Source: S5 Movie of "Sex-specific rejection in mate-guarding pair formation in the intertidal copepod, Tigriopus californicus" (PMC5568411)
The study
In this genus an adult male may clasp a potential mate with his first antennae and swim with her, for up to two weeks before copulation. A female generally mates with only one male in her lifetime. The authors put one target animal into the well of one adult male and film them from above for 10 min, comparing different kinds of target.

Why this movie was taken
It is an example from the tests of female mating status. One adult male (the possible capturer) and one previously mated adult female (the target) share a well of a 48-well plate, in 400 µl artificial seawater on an LED light pad, at about 23°C. The female had released her egg sac before the test. Animals are lab-reared, from a San Diego population; there is no surgery, stain or fluorescent marker. Single view, recorded at 30 frames per second, played at actual speed. No clock, scale bar or labels in the frames shown, so which animal is the male is not marked; where the clip falls in the 10 min is not stated.

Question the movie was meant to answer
How do the male and the mated female behave towards each other, do they make contact, and if so what does each do and for how long?

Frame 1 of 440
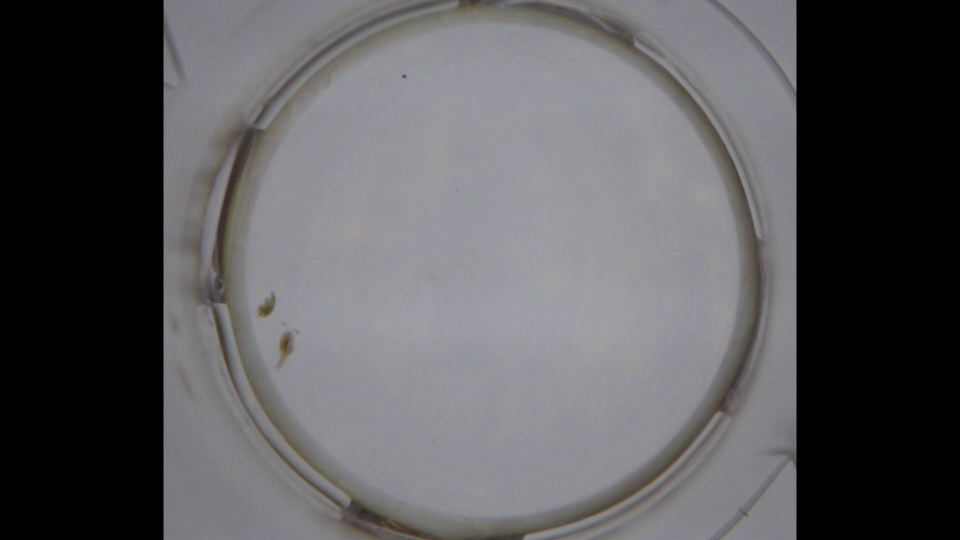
Two adult harpacticoid copepods share this well, and the test is whether the male treats an already mated female as worth guarding. In Tigriopus, the male's first antennae are hinged grasping organs that also carry sensory setae. He clamps a potential mate with them and may carry her for days until she can be inseminated. In other work on copepods, recognition at close range depends on chemical cues on the partner's cuticle as well as waterborne ones. Because a female generally mates once and stores that sperm, guarding a mated female should gain him little, and she may resist. The experiment therefore probes his discrimination and her response.

At the start the animals are separate, about one body length apart beside the well wall, with no clasp. One lies dorsal side up, its tapering abdomen behind and two curved first antennae spread in front, its head toward the other animal. Those stout, hooked antennae suggest that it is the male. The second copepod is flexed into a comma and seems to be seen from the side; it is probably the female, and no egg sac is visible, as expected after release. A single frame cannot show whether he is approaching or she is avoiding him.

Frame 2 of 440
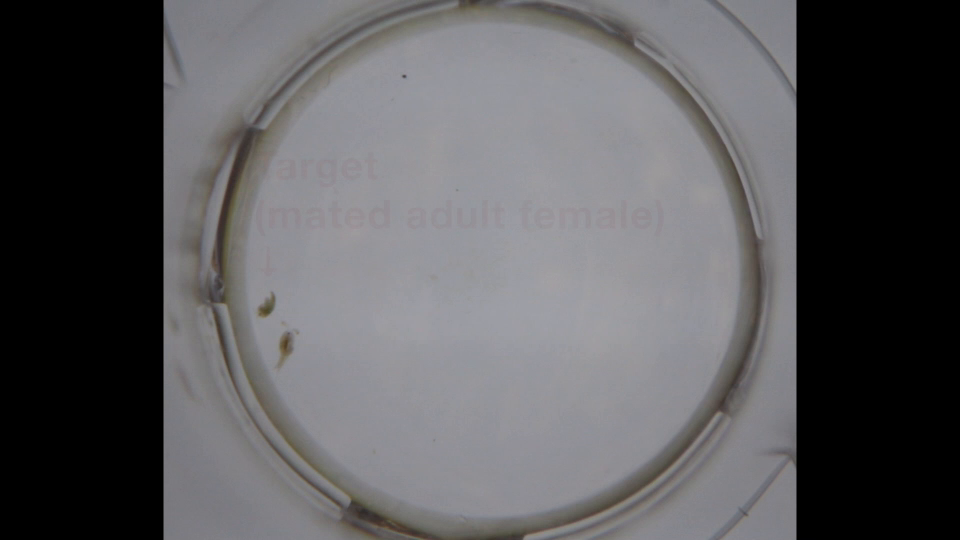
Neither copepod has visibly changed posture or position, and they remain unclasped, about a body length apart. The interval is only about a thirtieth of a second, and the clip may be held still while the authors' caption fades in, so this stillness says nothing about the male's interest or the female's willingness.

The caption does settle who is who: its arrow marks the flexed, comma-shaped animal nearest the wall as the mated female. The animal with spread, hooked first antennae is therefore the male, as inferred earlier from those grasping organs. His head and antennae already point toward her, so any clasp would need him to close a short gap. At this range he could probably sense waterborne cues from her, but cuticular cues would require touch, and no contact has happened yet.

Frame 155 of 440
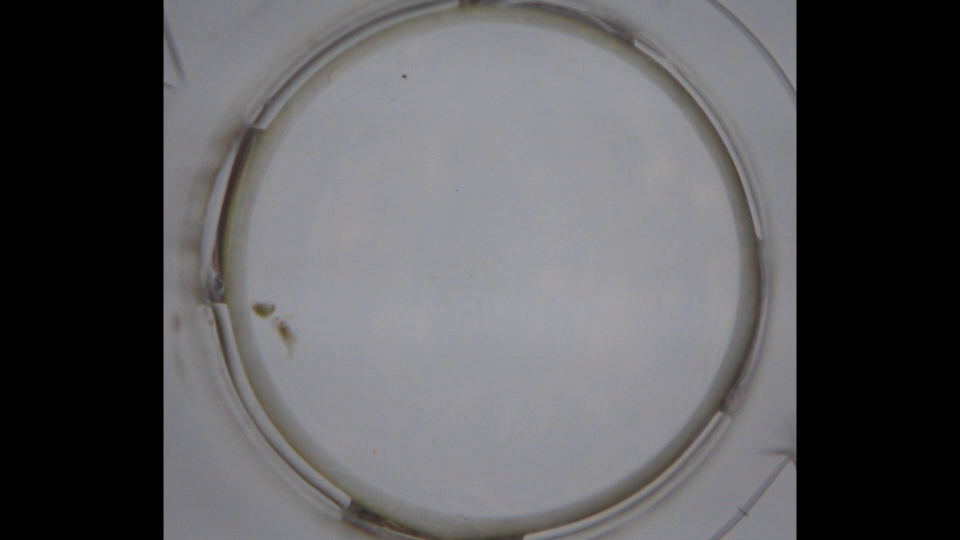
The male has turned toward the mated female and closed most of the gap, so his first antennae now reach close to her flexed body. Of the roughly five seconds between these frames, the first 4.5 are a still held under the captions; the animals are seen alive only for the last two-thirds of a second. He first creeps slightly, then at about 5.0 s pivots within two frames, swinging his abdomen around behind him, holds for about a tenth of a second and begins to move again, blurring as he surges toward her. This stop-and-go motion probably comes from power strokes of the swimming legs; a pale fringe along his flank may be those legs as he rolls.

The female starts to turn about a tenth of a second before he pivots, while he is still almost motionless, so that first turn is probably her own and not a push from his wake. She then swings crosswise to him as he pivots, still curled, and does not flee. His antennal tips may be touching her, which would let setae sample cuticular cues, but no closed clasp is visible. He has therefore approached her despite her mated status, without yet capturing her.

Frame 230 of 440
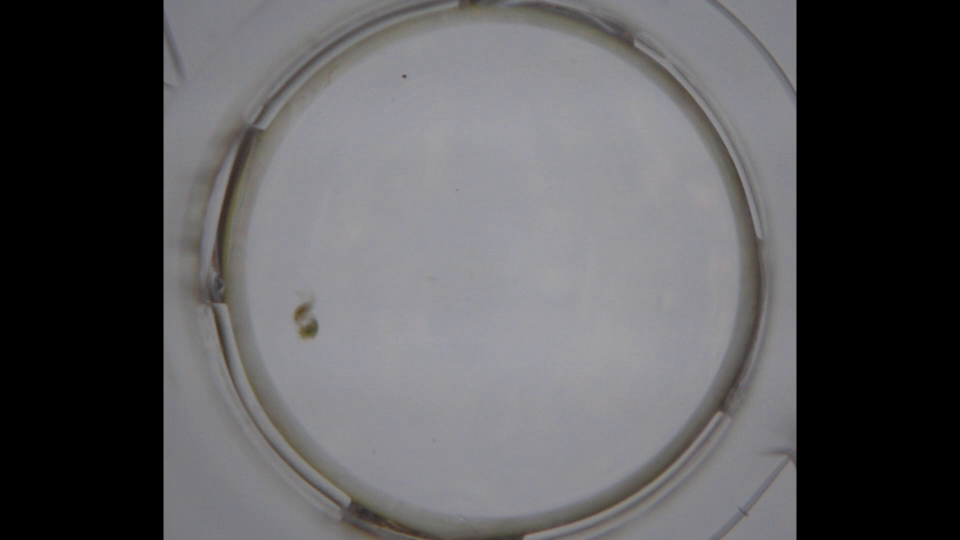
The male has captured the mated female, starting from her tail end. He reached her within a tenth of a second of the last frame, at about 5.2 s, as her slender abdomen pointed toward him; his head then stayed against her hind part while she extended that abdomen between them. His first antennae have probably closed on it, although their tips are not resolved. By about 6 s his body overlapped hers, and then lay beside it, as if he were creeping forward along her. In this genus guarding males hold the partner with these antennae, so this looks like a male working from a first hold toward a better one.

For about 1.5 seconds the pair hardly moved. From about 6.9 s the female repeatedly straightened and lashed, at one moment blurring while the male stayed sharp, and the pair jerked through about two and a half body lengths of path, ending less than one body length farther from the wall. She is therefore not simply curled and passive; swimming against his hold now seems likely. His abdomen also swings, probably as he keeps or shifts his grip. Her mated status has not prevented a capture attempt, but stable guarding is not established.

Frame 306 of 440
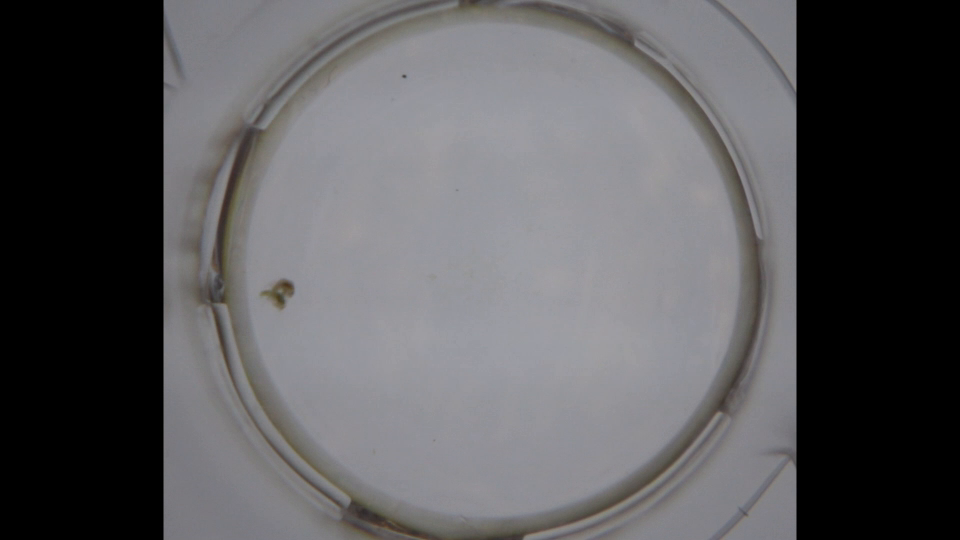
The pair is still locked in a struggle about 2.5 seconds on, rather than settled into guarding. The two bodies stay together through the whole interval, with no visible release, while they tumble through end-to-end, side-by-side and curled-ring arrangements. Separate animals would probably drift apart during such turns, which supports a lasting hold by the male's antennae, though the grip itself is unresolved.

The pair works hard for little gain. It covers roughly nine body lengths of path in sudden bursts of up to half a body length in a thirtieth of a second, yet ends only about one body length from where it began, nearer the wall. Between bursts it pauses beside the wall at about 8.5 s, and near 9.5 s the two lie almost still, curled together. The female keeps straightening out of her curl during the bursts, so she is probably swimming vigorously against the hold while the male clings on and shifts position. A male in secure control would be expected to travel with his partner on a steadier course. The animals differ enough in body tint to tell apart when they are sharp, but not every flexion can be assigned to one of them.

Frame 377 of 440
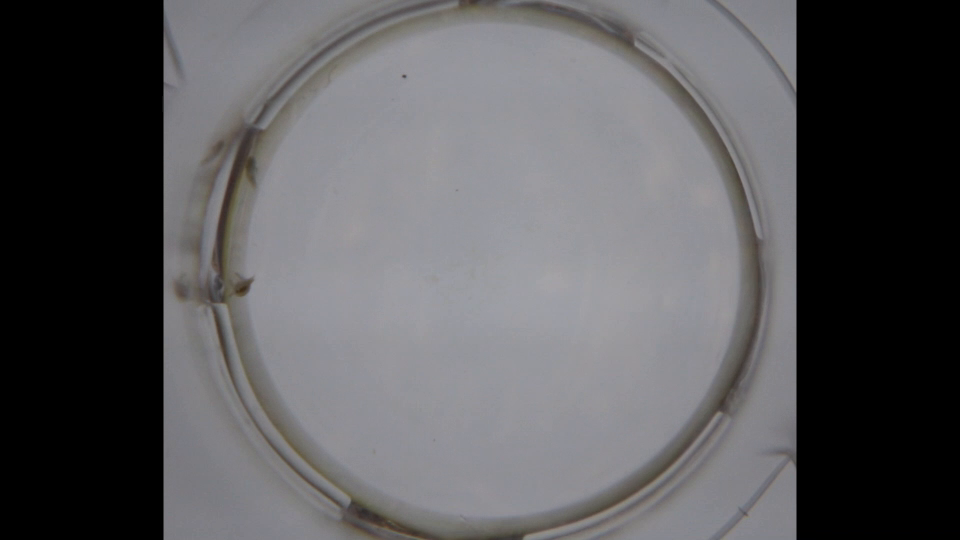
The capture has failed: the male no longer holds the mated female. The struggle first grew more violent. From about 10.5 s the still-joined pair shot along the wall for nearly five body lengths, looped back, and at about 11.2 s came apart. Contact had lasted about six seconds, far too brief to count as established guarding.

Their body tints show who did what. The male darted off, more than two body lengths in about a tenth of a second, while the female stayed tucked where they had separated for about a tenth of a second. He then hung still in open water for about 0.8 s with his first antennae spread, as she swam to the wall, along it and back out to within about two body lengths of him. He did not approach her. Both next dashed to the wall side by side; she moved on along it, widening the gap from about two to nearly three body lengths, and he flipped and stayed.

Her vigorous swimming may have torn her free, or he may have opened his antennae after contact cues marked her as a poor prospect. That he was the one to dart off fits a voluntary release but does not prove it.

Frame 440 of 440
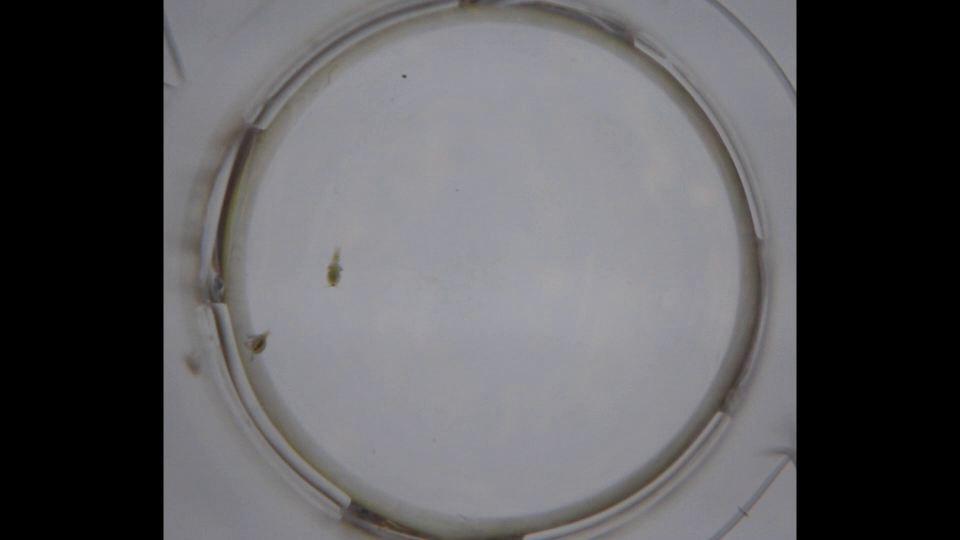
The copepods remain apart as the clip ends, so the male's capture attempt has not become guarding. They did not touch again in these two seconds and never came closer than about two body lengths. The female went a little farther along the wall, turned out into open water and hopped back until she lay about two and a quarter body lengths from the male. He held still against the wall for nearly a second, then shifted about one and a half body lengths along it, which widened the gap again. They end about two and a half body lengths apart, with no chase or clasp.

The open-water animal keeps the female's body tint and seems to carry fine, straight first antennae rather than stout hooks; the flexed one at the wall has the male's tint.

The male's failure to resume could reflect rejection after contact cues, fatigue or just a pause. Her return toward his side of the well suggests that she was not strongly avoiding him once free, though she may simply have been exploring. He evidently did not ignore a mated female at first, but this encounter gave no lasting hold.

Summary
A male *Tigriopus* guards by clamping a partner with his hinged first antennae, whose setae can also sample her. Here he caught a mated female and lost her after about six seconds. They began about a body length apart, and the opening 4.5 s is a still held under the captions. At about 4.9 s the female began to turn; a tenth of a second later he pivoted toward her, and at about 5.2 s he made contact at her tail end. The pair was nearly stationary until about 6.9 s, while he came to lie over and then beside her. She then straightened and lashed repeatedly, and the joined pair moved in bursts, covering roughly nine body lengths of path by 10.2 s for about one body length of net travel. After a last dash along the wall and back, they separated at about 11.2 s. The male darted more than two body lengths away and hung still; she circled. They stayed at least about two body lengths apart to the end (14.7 s), she in open water and he at the wall.

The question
Largely answered for this encounter. The male approached the mated female, made contact at her hind end and almost certainly grasped her, since the bodies stayed together through violent tumbling from about 5.2 to 11.2 s. She did not flee at first, but from about 6.9 s she swam vigorously in his hold. The authors' legend to the slow-motion version likewise describes a caudal hold, the male crawling along her back while she swims vigorously, and his detachment. Not resolved are the antennal grip itself and whether she broke it or he let go. In the paper's example with another adult female, the male kept hold for about 12 s, to the end of the clip, while the pair travelled widely around the well; in its male-to-male example, the capturer was detached in about 7 s. Single clips cannot show that mating status caused the failure here.

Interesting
1. The pair was almost still for the first 1.5 s or so of contact, and the female's lashing began after the male had moved along her body. His advance, or cues passed by touch, may trigger rejection. Confidence is high for the delay, low for the cause. Score the delay from contact to struggle against the male's position on virgin and mated females and on males.

2. After release the male did not pursue, though the female twice came to within about two body lengths of him, first as he hung motionless with antennae spread. Contact cues may have lowered his motivation, or he may have been recovering or unable to detect her. Confidence is high for the lack of pursuit, low for the reason, because only 3.5 s are shown. Score re-approach over the full 10 min, and offer him a fresh virgin female after release.

3. The two animals differ in body tint throughout, the male's body looking browner, which lets them be followed through separation. The male is also the browner animal in the paper's other male-female clip, but the two males in the male-to-male clip differ from each other too, so tint is not a safe marker of sex. *T. californicus* owes its reddish hue to astaxanthin made from dietary carotenoids (PMC7600253); gut algae or ovarian stores could also contribute. Confidence is high for the difference, low for the cause. Starve and refeed both sexes, then measure carotenoids and image ovaries.

